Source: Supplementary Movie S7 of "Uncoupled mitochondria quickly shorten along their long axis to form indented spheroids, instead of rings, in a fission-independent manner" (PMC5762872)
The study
The authors treat cultured cells with CCCP, an uncoupler that removes the mitochondrial membrane potential, film the mitochondria live, then fix the cells and reconstruct the same mitochondria in 3D by FIB-SEM electron microscopy.

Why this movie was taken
It is the live-imaging half of one such correlative experiment, following a single mitochondrion that was later examined by electron microscopy. The cells are mouse embryonic fibroblasts (MEFs), apparently the Su9-RFP line, whose red fluorescent protein labels mitochondria; the signal is shown here in grey. It is confocal imaging, with 10 µM CCCP in the medium added during acquisition and fixative added near the end. The methods give one image every 4 s for about 10 min; the frames at which CCCP and fixative arrive are not stated. The file is a very small single panel without a clock or scale bar. A cyan arrow presumably marks the tracked mitochondrion.

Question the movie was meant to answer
What, if anything, happens to the shape, size and position of this mitochondrion over the minutes around CCCP addition?

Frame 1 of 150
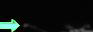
The subject is a mitochondrion in a living mouse fibroblast, most likely still energised, since CCCP is added during acquisition. Its respiratory chain normally pumps protons out of the matrix across the folded inner membrane, and the resulting potential drives ATP synthesis and protein import. The Su9 presequence carries RFP into the matrix. Protein already imported should stay there after depolarisation, so the signal reports matrix shape and position rather than potential.

In fibroblasts generally, mitochondria are tubules shaped by fusion (mitofusins, OPA1) and Drp1-driven fission, and moved along microtubules by motors. CCCP shuttles protons back across the inner membrane and collapses the potential. The test is whether this tubule then divides, retracts, swells or curls into a rounded or ring form, which fission alone would not explain.

At this moment the mitochondrion appears elongated: a slightly brighter end lies at the arrow tip, and a thin, faint stretch runs from it toward the brighter mitochondria, which are probably nearer the cell centre. The bright end could be a thicker tip, a part lying better in focus, or a separate short mitochondrion; at this resolution its continuity with the faint stretch is uncertain.

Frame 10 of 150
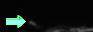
Over these 36 s the mitochondrion switches between two shapes, a short tubule and a compact round body, without settling into either. It starts elongated, shortens, is a single spot by frame 5, stretches out again by frame 7, is round at frame 9 and is a short rod now. Each change takes only one or two 4 s intervals and reverses, which argues against lasting swelling.

The tubule may be shortening and re-extending as microtubule motors and tethers pull on it, or curling briefly. It could also be tilting end-on to the focal plane, which would look round and brighter without any true shape change.

The thin stretch ran on from the tip at frame 3, supporting one continuous tubule then; its loss in the round phases does not prove fission, since a faint trail is visible again now. Neighbouring mitochondria have extended toward it or come into focus. Whether CCCP has arrived cannot be told.

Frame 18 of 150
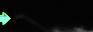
The mitochondrion now stretches away from its neighbours as one long, thin, curved tubule. It stays a short rod through frame 11, lengthens by frame 13 and bends sharply at frame 14. Most of the extension then comes within about 16 s: the tip advances and arches over by frame 18 while the neighbouring mitochondria move little.

Kinesin pulling the tip along a microtubule would fit this; in other cells, kinesin-1 draws thin tubules from mitochondria in this way. The thick, bright section lies behind a fainter tip at frame 15, then evens out into a dim, nearly uniform strand. Matrix RFP is probably spreading through a longer, narrower compartment, though drift out of focus could add to the dimming.

The faint stretch now reaches the neighbouring mitochondria, so a separate short mitochondrion, allowed for in the first note, is less likely, though fusion cannot be excluded. Nothing here shows fission, swelling or retraction. Extension does not prove an intact potential, because motors use cytosolic ATP.

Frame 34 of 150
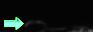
The mitochondrion finishes its outgrowth and then draws back, so the long tubule was a temporary extension. The tip advances until about frame 21, then retreats toward the neighbouring mitochondria over the next 50 s or so, more slowly than it went out. The base of the arch hardly moves while the free part shortens to roughly half, so this is retraction of the distal arm rather than drift of the whole organelle.

At frame 23 the tip is a bright knob on a wavy strand, and by frame 26 it hooks over. That slack shape suggests the outward pull has been lost, perhaps as kinesin let go, leaving membrane tension or dynein to bring the tip back. The distal arm is brighter at frame 31, as expected if matrix RFP is packed into a shorter, thicker tubule, though refocusing could contribute.

A faint strand still leads to the neighbours, and the dim patch behind the tip at frame 34 is too close to the arrow to indicate fission. Retraction could be an early CCCP effect, but the earlier back-and-forth makes ordinary motility equally plausible.

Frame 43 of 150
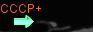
CCCP is marked as added in this interval: the label is absent at frame 36 and present from frame 37, so the retraction described earlier came before treatment and fits ordinary motility. In other cells, CCCP at such doses dissipates the potential within seconds to a few minutes, so this mitochondrion is probably depolarising now, although matrix RFP cannot show it.

Frames 37 and 38 are empty, as at the same step in other recordings of this study, so imaging was probably interrupted and the true gap may be longer than 8 s. The picture returns blurred at frame 39 and sharp at 40. The mitochondrion then has a thin distal arm and a thick end nearer its neighbours, with about twice the RFP signal of frame 36. The neighbours brighten too, so a new focal plane probably explains much of this. The thick end has a hint of a dark centre at frame 40 and is a bent knob by frame 43, which could be the start of curling or local swelling.

A fine strand runs from the thick end to a branch point of the neighbouring tubules at frames 40 to 42, so the two are probably still joined or touching. The neighbours remain elongated.

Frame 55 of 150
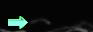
The mitochondrion parts from its neighbours and becomes a thin, arched tubule that moves as a unit, so about 70 s after the CCCP label appeared it is still elongated and mobile. Its thick end lies against the neighbouring tubule at frames 44 to 46, a narrow gap shows from frame 47, and by frames 54 and 55 the gap is wide with no signal across it. The fine link seen at frames 40 to 42 is therefore lost. Division from the network would look like this, but so would two touching mitochondria moving apart or a link too thin to detect.

The thick end changes from a bent knob to a spindle by frame 47 and a compact bulge at frame 49, then shrinks until the tubule is nearly uniform at frame 55. This weakens the idea that the knob was the start of lasting curling or swelling. Total RFP signal falls by about 40% from frame 43 while the neighbours hardly dim, so spreading of matrix RFP cannot explain the change alone; the organelle has probably also moved partly out of focus.

Both ends shift toward the neighbours until about frame 49, then move back outward, fastest after frame 51. The neighbours do not follow, so motors or microtubule movement probably drive it.

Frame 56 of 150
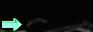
The mitochondrion keeps moving outward as a whole, now free of its neighbours. In this single 4 s step its leading end advances and dips, the trailing end follows by a similar distance, roughly a sixth of the organelle's length, and overall length hardly changes. This is transport of the whole organelle and not stretching from one end. The top of the arch also shifts the same way, about half as far as the ends, so the bent shape is partly carried along. Transport along a curved microtubule bundle could contribute, but one step cannot separate that from a flexible tubule being pulled and rebent. The neighbouring mitochondria do not make the same outward shift, so drift of the cell or stage is unlikely.

About 76 s after the CCCP label appeared, the mitochondrion is still a motile tubule, with no ring or swelling. If it is depolarised, motors could still run on cytosolic ATP from glycolysis.

The small bright bulge at the trailing end has faded and the leading end is slightly brighter, possibly through matrix RFP redistribution or a focus change. The trailing end draws out no visible strand as it moves, so no tether to the neighbours is apparent.

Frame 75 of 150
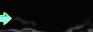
The mitochondrion keeps wriggling and travelling outward but does not change into a new form, even about 150 s after the CCCP label appeared. It kinks sharply at frame 59 as its trailing part swings up, becomes wavy by frames 62 and 65, nearly straight at frame 69, and then tilts the other way. Its leading end advances until about frame 69, holds, then slips partway back by frame 75. Length and width stay roughly constant, so the tubule is bending and pivoting rather than retracting, swelling or curling into a ring.

These reversals fit a flexible tubule pulled at changing points by motors or carried on moving microtubules, and they make transport along one fixed curved track unlikely.

Uneven brightness at frames 59 and 65 is not followed by lasting separation, so fission within the tubule is not supported. The gap to the inner neighbours widens without a visible strand, so it stays detached from them, although it now lies just above other mitochondria that run along the same region. The still-elongated neighbours suggest any depolarisation has not yet reshaped them either.

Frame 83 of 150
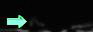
The mitochondrion reverses course and folds up, about three minutes after the CCCP label appeared. Over 32 s both ends move toward the inner neighbours, the leading end nearly twice as far as the trailing one, and the tubule goes from a shallow wave to an arch by frame 78, a steeper hoop at frame 80 and a sharp bend with two limbs by frame 83. The ends come closer, but the two limbs together are about as long as before, so this is mostly bending rather than shortening, with no swelling.

The leading end dips onto a brighter mitochondrion below it at frames 79 to 81, where their signals merge, and is clear of it again by frame 83. This could be contact or simple overlap. A faster leading end pressing on a slower trailing one would fold the tubule, perhaps through dynein or microtubule movement. The curvature builds steadily, unlike the earlier wriggling, so it could be the start of depolarisation-linked curling; a ring has not formed, and the frame 59 kink reversed. Dimming suggests part may tilt out of focus.

An inner neighbour shows a gap from frame 80, possibly fission or just separation of two overlapping tubules.

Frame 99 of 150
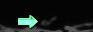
The mitochondrion undoes its fold, then begins to curl at its outer end, about four minutes after the CCCP label appeared. The two limbs collapse into a compact knob with a thin tail by frame 86, open into a thick rod at frame 88, and form a nearly straight tubule with slightly bulbous ends at frame 91. The steady bending I flagged at frame 83 was therefore reversible.

The outer end then looks hooked at frames 94 and 96, surrounds a faint dark centre at frames 97 and 98, and keeps only a trace of it at frame 99 as the inner part swings away as a tail. A tubule bending back on itself would give this shape, and so would local swelling with matrix RFP displaced to the rim. It is dim and barely resolved, so a true ring is unproven.

The whole organelle has also shifted toward its neighbours. They stay elongated. The gap seen among them from frame 80 fills in by about frame 93 and opens again at frames 98 and 99, as the ends of separate or crossing tubules would do when they meet and part, so fission there is not shown.

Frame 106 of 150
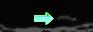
The mitochondrion opens the curl I flagged at its outer end within one 4 s step and travels back inward as an elongated tubule, so that curl was transient and not the start of a lasting ring. By frame 100 it is an open J with its inner limb raised. That limb then swings down by frame 103, and the whole tubule forms an arch and finally a shallow wave.

Its inner end leads and its outer end follows, covering roughly one body length in 28 s, fastest near the end. A neighbouring tubule's end moves the opposite way, so stage drift cannot explain this. Dynein pulling on the inner end is a reasonable guess, though microtubule polarity is unknown.

A knob at the outer end at frames 103 and 104 disappears by frame 105, arguing against progressive swelling; a brief fold or tilt is likelier. Over 4.5 minutes after the CCCP label appeared, the mitochondrion remains mobile and unfragmented, with no stable rounding.

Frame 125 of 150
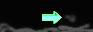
The mitochondrion changes from a mobile tubule into a compact, hollow-looking body about five minutes after the CCCP label appeared. It bends into a U by frame 109, becomes an open C at frames 110 to 112, closes up at frame 113, and by frames 114 and 115 its matrix RFP surrounds a dark centre. That centre stays visible until about frame 122, longer than in the frame 99 curl, although an outward-pointing tail appears. By frame 125 the centre has blurred and a stubby, tailed body remains.

The long axis falls to about half between frames 106 and 115, while the total RFP signal stays within about 10%, so the organelle has reshaped without losing a detectable piece. The closing C favours bending until the ends meet, but the ends could then merge into an indented, bowl-like body; confocal imaging cannot separate these, and electron microscopy could.

From frame 119 the mitochondrion hardly travels. Falling ATP, lost motor attachment or unmarked fixation could explain that slowing. Among the farther neighbours, however, a tubule rises into an arch around a dark space by frames 118 to 120, so movement continues there. Depolarisation-linked remodelling is now more plausible, but persistence still needs testing.

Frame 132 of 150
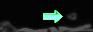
The mitochondrion draws in its tail and settles back into a compact body with a dark centre, a little over six minutes after the CCCP label appeared. The tail stays drawn out until frame 128, becomes a blunt rod by frame 129, and the body broadens into a rounded triangle at frame 130. By frame 132 matrix RFP forms a nearly closed, teardrop-shaped rim.

The hollow form lost at frame 125 has therefore returned in almost the same place, which favours remodelling over another passing bend. The tail may be closing against the body, making a loop, or being absorbed as the body flattens into a bowl. A hollow seen edge-on would also look rod-like, so rotation could explain part of the change.

Continued reshaping makes completed fixation an unlikely cause of the slowing seen from frame 119. The nearer neighbours stay elongated, but a farther one keeps the arch it raised earlier, lifting higher around a dark space. That could be an ordinary bend, yet it means the tracked body may not be the only one curling. No fission is visible.

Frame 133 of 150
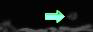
The mitochondrion stays a compact, rounded body in almost the same place, about six and a half minutes after the CCCP label appeared, and this 4 s step gives no clear sign of a new shape change. Its matrix RFP is dimmer and more evenly blurred, with the dark centre barely visible and the side facing the arrow fading to a faint taper. The neighbouring mitochondria also look slightly dimmer and softer, so a small focus shift probably explains much of this, and the hollow need not have filled in.

A slight tilt of a bowl or loop would hide the centre in the same way. The body has not stretched back into a tubule, as the earlier curls did at frames 91 and 100, so the shortened form is holding for now. Loss of the dark centre in one frame cannot separate a curled ring from a bowl, and no fragments appear.

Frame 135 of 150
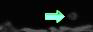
The mitochondrion holds its compact, hollow form and becomes rounder, about six and a half minutes after the CCCP label appeared. The dark centre, barely visible at frame 133, returns faintly at frame 134, and by frame 135 matrix RFP forms a small ring-like rim around it. The hollow had therefore not filled in, which supports the focus or tilt explanation for its brief loss. The taper facing the arrow becomes fainter and shorter, probably as the last of the tail joins the body or turns out of focus.

The rim is brighter on the side away from the arrow, which would suit a tubule curled until its ends nearly meet, or a tilted bowl. Uniform swelling with evenly spread matrix protein would not leave a dark centre. The body stays in place while a neighbour farther off still shifts and changes outline, so the cell is probably not yet fully fixed. No fragments appear.

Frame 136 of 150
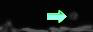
The mitochondrion stays a compact, rounded body in this 4 s step, a little over six and a half minutes after the CCCP label appeared, with no sign of stretching back into a tubule. Its rim is harder to separate from the dark centre, as happened at frame 133 before the hollow returned. Its total RFP signal hardly changes, and the neighbouring mitochondria keep nearly the same outlines and brightness, so matrix protein has probably not been lost and a slight tilt or focus change of this mitochondrion alone is the likelier cause.

The taper facing the arrow is almost gone, which fits a tail that has joined the body but could equally be lost in the blur. The body shifts by a small fraction of its width, away from the side where the tail was; the arrow was moved farther than the mitochondrion. No fragments appear, and fixation cannot be judged from one interval.

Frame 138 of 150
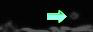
The mitochondrion keeps its compact, hollow form, about six and three-quarter minutes after the CCCP label appeared. A faint dark centre with a rim of matrix RFP around it is back at frame 137 and still present at frame 138. The blurring at frame 136 was therefore more likely tilt or focus than a lasting change.

The hollow has now returned after more than one blurred phase without the body re-extending as a tubule, unlike the earlier transient curls. That makes a lasting change of shape more likely, although a closed ring and a tilted bowl still look alike here. The body moves by only a fraction of its width, away from the side where its tail was, and looks slightly broader at frame 138, which could be a small rotation.

The neighbours still move: one raised tubule end leans over by frame 137, and a notch deepens between two others. The cell is therefore probably not fully fixed. The notch may be overlapping tubules separating, so it does not show fission.

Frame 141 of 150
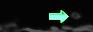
The mitochondrion keeps its hollow form through this 12 s, about seven minutes after the CCCP label appeared. Matrix RFP surrounds a dark centre at frame 139, the centre blurs somewhat at frame 140, and a nearly complete rim is visible again at frame 141, although the hollow is no deeper than in the first ring-like frames after frame 115. This persistence strengthens the case for lasting remodelling, probably a response to depolarisation, though an untreated mitochondrion would be needed to establish cause. A closed loop and a bowl seen face-on still look alike.

The rim changes from nearly round to slightly oval, with a blunt corner on the side away from the arrow, opposite the former tail. This could be a small tilt or mild deformation rather than a new tail. The body drifts slowly in that same direction, far more slowly than the tubule travelled before it rounded up; parts of the neighbouring mitochondria shift the same way, so cell or stage movement may contribute.

The raised neighbouring tubule flattens by frame 141, so some mitochondrial movement probably continues and fixation looks incomplete. The tracked body shows no fragments.

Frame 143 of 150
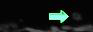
The mitochondrion keeps its compact, hollow form just over seven minutes after the CCCP label appeared, with no return to a tubule. The dark centre is clear at frame 142 and fades at frame 143, when several neighbours also dim, so a focus shift probably explains much of the fading. Matrix RFP becomes broader on the rim facing the neighbouring mitochondria, leaving the hollow off-centre. A tilted bowl would look like this, but so would a curled tubule with overlapping ends. The slight drift continues away from the side of the former tail, and the blunt corner on the leading side is too faint to count as a new tail.

Among the farther neighbours, the tubule ends look patchier, and a small round spot appears beside them at frame 142, then shifts slightly. It could be a small mitochondrion, a fragment or a tubule tip entering focus; no division is seen. Its movement suggests that fixation is still incomplete, although drift could contribute.

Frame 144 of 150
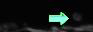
The mitochondrion stays a compact, rounded body in this 4 s step, about seven minutes after the CCCP label appeared, with no re-extension into a tubule. Its matrix RFP is still faint, with only a hint of a dark centre and a slightly stronger rim on the side facing the neighbouring mitochondria and away from the arrow. The hollow is therefore neither clearly lost nor better resolved, and a curled loop and a tilted bowl both remain possible. Its displacement is a small fraction of its width, much less than in the earlier tubule phase, so it remains nearly stationary.

The small round spot beside the farther neighbours is no longer where it was; a fainter spot lies closer to them. This could be the same object moving inward, or one leaving focus as another enters. The main neighbouring tubules hold their positions, so drift is a poor explanation, but one interval cannot establish whether fixation has begun.

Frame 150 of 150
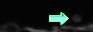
The mitochondrion ends the movie as a compact, rounded body, about seven and a half minutes after the CCCP label appeared, and never re-extends. Its dark centre shows at frame 146 and only faintly at frames 147 and 149, with much less contrast than before, and it is barely resolved at the end. The body and several neighbours dim while others do not, so part of the cell has probably left the focal plane. The rounded form itself, first seen at frames 113 to 115, has outlasted every earlier curl. Lasting remodelling from a mobile tubule, without a detected loss of material at the rounding step, is the best reading. Collapse of the potential is the likely trigger, though no untreated comparison is shown. A closed loop and a bowl cannot be separated here; the electron microscopy could do that.

The body drifts toward its neighbours by only a fraction of its width, and over the last four frames it does not measurably travel. Among the farther neighbours, the flat, patchy stretch arches again around a dark space from frame 146, as it did at frames 118 to 140. This may be a tubule curling or an ordinary bend, but it shows that fixation was incomplete when it formed. The small round spot merges with or fades beside the nearest tubule end.

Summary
Respiration normally maintains the membrane potential, fusion and fission set mitochondrial shape, and motors, probably on microtubules, move and bend the organelle. Matrix RFP reports shape, not potential. Before CCCP (0 to about 2.3 min), the mitochondrion switched between rod and spot, extended as a long thin tubule faintly continuous with its neighbours by about 1.3 min, and partly retracted. The CCCP label was present by frame 37 (about 2.4 min), where imaging was probably interrupted. The faint link to the neighbours was lost between about frames 44 and 55, by division or by parting of touching mitochondria. For over four and a half minutes after the label it remained an elongated, motile tubule that wriggled, reversed, folded and briefly curled, each time reopening. From frame 106 (7.0 min) it bent into a U, then an open C, and by frames 114 and 115 (7.6 min) matrix RFP surrounded a dark centre. Its tail had been drawn in by about frame 132 (8.7 min). It stayed compact, drifting only slowly, to the end (9.9 min). The nearer neighbours stayed elongated; a farther one arched around a dark space from about frame 118. I could not identify when fixative acted.

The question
The mitochondrion changes from a mobile tubule (frames 55 and 106) to a compact, apparently hollow body (frames 115, 132 and 141) that is still round, though poorly resolved, at frame 150. Its projected long axis falls to about half while its total RFP signal stays within about 10%, so no detectable piece is lost at that step; this does not establish a volume change. It moves well over a body length along its neighbours, reversing at times, and hardly travels after frame 119. The movie answers clearly that shape and projected length change, but only partly what the final form is: a closed ring, an overlapping curl and a bowl look alike. In other work on CCCP-treated mouse fibroblasts, ring- or cup-like mitochondrial spheroids were described (PMC4247758, PMC4332965). Five other mitochondria filmed in this study also form a hollow body after the CCCP label that then persists, which supports CCCP as the cause. Potential was not reported, none of these movies shows a mitochondrion left untreated throughout, and late fixation could contribute to the slowing.

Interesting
First, curls at frames 83 and 99 reopened, whereas the form at frame 115 persisted. In another movie of the study a tubule likewise bends sharply just before it becomes hollow. Bending may be ordinary, with a later step stabilising it, perhaps end contact or membrane remodelling. Confidence is moderate; film vehicle-treated cells and compare curl lifetimes, with and without Drp1 or OMA1.

Second, movement continued for over four and a half minutes after CCCP, then slowed sharply as the hollow form appeared. The delay, about 77 frames after the label, is much longer than the roughly 10 to 30 frames in the other five movies, so depolarisation alone may not set the moment of rounding. Falling ATP or loss of motor attachment could release the tension that keeps a tubule extended. The cause is speculative; image TMRM, an ATP sensor and microtubules together, and depolymerise microtubules without CCCP.

Third, the mitochondrion remodelled only after it was free of its neighbours, and the nearer, connected neighbours stayed tubular, although a farther stretch was arched from about frame 118 to 140 and again from frame 146. Network connections may resist curling, or some neighbours may respond in the same way but less completely. Confidence is low with one example; score many mitochondria by length and connectivity, using photoactivatable matrix GFP to test continuity.

